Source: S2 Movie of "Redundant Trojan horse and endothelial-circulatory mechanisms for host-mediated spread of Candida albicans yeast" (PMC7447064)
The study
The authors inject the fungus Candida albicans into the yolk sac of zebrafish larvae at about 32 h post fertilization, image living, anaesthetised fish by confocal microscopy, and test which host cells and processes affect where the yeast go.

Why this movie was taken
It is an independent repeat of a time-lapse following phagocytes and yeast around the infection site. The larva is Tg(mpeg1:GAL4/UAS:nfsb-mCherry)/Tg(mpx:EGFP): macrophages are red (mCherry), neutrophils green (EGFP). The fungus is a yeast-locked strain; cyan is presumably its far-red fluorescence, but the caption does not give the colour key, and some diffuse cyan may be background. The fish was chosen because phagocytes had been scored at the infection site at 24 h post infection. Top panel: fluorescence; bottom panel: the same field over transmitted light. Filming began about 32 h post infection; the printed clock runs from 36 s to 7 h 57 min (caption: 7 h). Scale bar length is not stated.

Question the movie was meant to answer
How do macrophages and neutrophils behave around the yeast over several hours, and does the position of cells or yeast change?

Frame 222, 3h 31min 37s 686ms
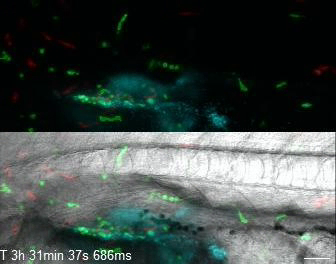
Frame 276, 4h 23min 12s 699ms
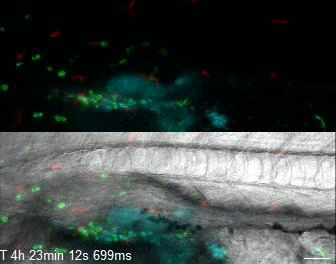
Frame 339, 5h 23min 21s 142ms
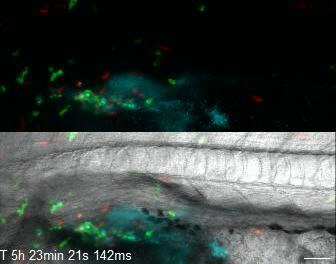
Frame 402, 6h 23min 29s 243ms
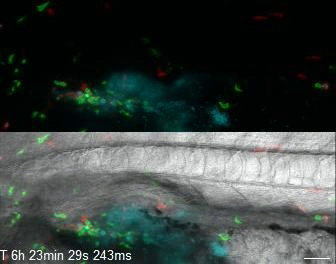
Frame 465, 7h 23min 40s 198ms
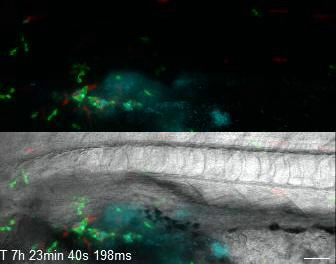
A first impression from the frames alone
Neutrophils abandon the half of the band that loses its yeast signal and later condense with macrophages into a compact clump at the head end. Seen: EGFP leaves the tailward half between about 3 h 30 and 3 h 50 min, as its last bright yeast disappears. The headward share of band EGFP rises to over four fifths. Macrophage signal rises there around 6 h 10 to 6 h 40 min, and a compact mixed clump exists by 6 h 53 min. Known: neutrophil swarms can be organised by local attractants, and macrophages can limit or clear them. Inference: one deposit splits into a cleared zone and a persistent focus, so retention is controlled over a fraction of the band. The late macrophages may be containing the focus or clearing spent neutrophils.

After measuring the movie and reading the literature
Neutrophil signal drops where yeast remain
In one infected zebrafish larva, neutrophil signal fell by about two thirds within roughly a quarter of an hour in one stretch of a yeast deposit although the yeast signal there hardly changed, and macrophage signal later grew at the head end.

What speaks against the finding comes first. The proposed cause, yeast loss, fails: in the stretch that emptied, yeast signal stayed at 0.90 while EGFP fell to 0.35. EGFP change did not track yeast change in any of three movies. The tests that would decide the rest, tracking cells in z-stacks, a yeast viability reporter and a death marker, cannot be run on this file.

Seen: the deposit is an elongated band on the upper yolk, crowded with both phagocytes. Tailward EGFP has its largest step of the film at frame 222, about 3 h 31. It is one event, in 1 of 3 non-overlapping zones of one fish. It empties mainly x105-130 in 10-15 minutes and later partly refills. Its depth depends on the cyan correction, but a fall to half or less survives all three factors tried.

The number of cells is uncertain. Summed signal suggested 5-8 cell equivalents; countable blobs fall only from about 2.2 to 1.6, then 1.1. In the same frames signal rises below the band and then to its left, and whole-field EGFP shows no matching loss, so leaving is more likely than dying. Head EGFP sum rises but head blob counts do not, so transfer to the head end is not shown.

The yeast moved rather than vanished: a bright ridge slid headward by about 27 pixels, more than the roughly 7-pixel drift, into or beside the stretch that later emptied. Macrophage red in that stretch also fell, to 0.61, which keeps a depth effect alive; Methods describe maximum projections in general.

Late on, macrophage signal rises at the head end, steepest at about 5 h 38, earlier than claimed. Neutrophils were already concentrated there and do not become tighter. The head share is about 0.6-0.73, not over four fifths unless correction or boundary is changed.

Repeat: the sequence is absent from both testable movies. A halving with yeast kept occurs in 0 of 5 zones in S1 and 1 of 7 in S18, the latter with wild-type fungus. I withdraw my earlier wording that such falls are common.

The source paper reports whole-site phagocyte decline (S5 Fig) and macrophage exit (Fig 2A), not this event. The nearest opened paper, PMC6856356, describes neutrophil clustering and dispersal at wounds. What is left as new is one example on a deposit that persists; its cause is untested.

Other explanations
1. Yeast loss releases neutrophils (first reader), 7%. For: slow earlier dimming of the tailward half; in S18 one zone of 7 loses EGFP to 0.36 while blue falls to 0.70. Against: yeast unchanged at the step; no EGFP-yeast correlation in any of three movies. Dead but fluorescent yeast not excluded.
2. Depth or overlap: phagocytes in other planes, or neutrophils stacking or moving behind others, 13%. For: macrophage red in the gap fell too (0.61); few blobs lost. Against: Methods say stacks were compiled as maximum projections (not stated for this movie), yeast sharpness does not step (Laplacian 65.0 to 68.5, then 50.8).
3. Macrophages on the yeast exclude neutrophils, 10%. For: red and yeast remain in the gap. Against: red falls as well; contact not tested.
4. Bleed-through or compression changing the estimate, 8%. For: depth of fall depends on the correction factor, and colour is blocky. Against: a fall to half or less survives all three factors and is visible by eye.
5. Death, 4%. Against: whole-field EGFP has no matching loss; no death marker, so not excluded.
6. Drift, 3%. Against: about 7 px over the film, gradual.
Late clump: containment versus clearing of neutrophils cannot be told apart.

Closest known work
Nearest: PMC6856356 (opened, passages): neutrophils at zebrafish wounds cluster then disperse, regulated by Cxcr1 and Cxcr2. Same: live clustering and dispersal. Differs: sterile wound. Left as new: one example on a fungal deposit where the yeast signal stays.
PMC7447064 (source, opened): whole-site phagocyte fall and macrophage exit with yeast; no sub-region or neutrophil step.
PMC8298094 (opened, passages): transient and persistent swarms at tailfin wounds, persistent ones stable for a mean 2.17 h. Differs: wound; no neighbouring focus.
PMC6520444 (opened, passages): both phagocytes attack Candida in the swimbladder; no exit described in passages read.
PMC8648768, PMC7184738, PMC12256248 (not opened; search entries only): swarm self-limitation and cloaking commentary; swarming on Candida in vitro. Leads only.

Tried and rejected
Yeast loss coinciding with EGFP loss: rejected. EGFP change following yeast change across zones: no correlation in 3 of 3 movies. 'Comparable falls are common': rejected with non-overlapping zones (a check against). Five to eight cells leaving: not supported by blob counts. Gain at the head as a count: not seen, although head EGFP sum rises. Late EGFP condensation: rejected. Registration of pigment and gut returned zero, probably locked to fixed texture, not relied on. S1 blue is 4-8% saturated, so yeast constancy there is weak evidence. S10/S11: green is tnfa and neutrophils are defective.

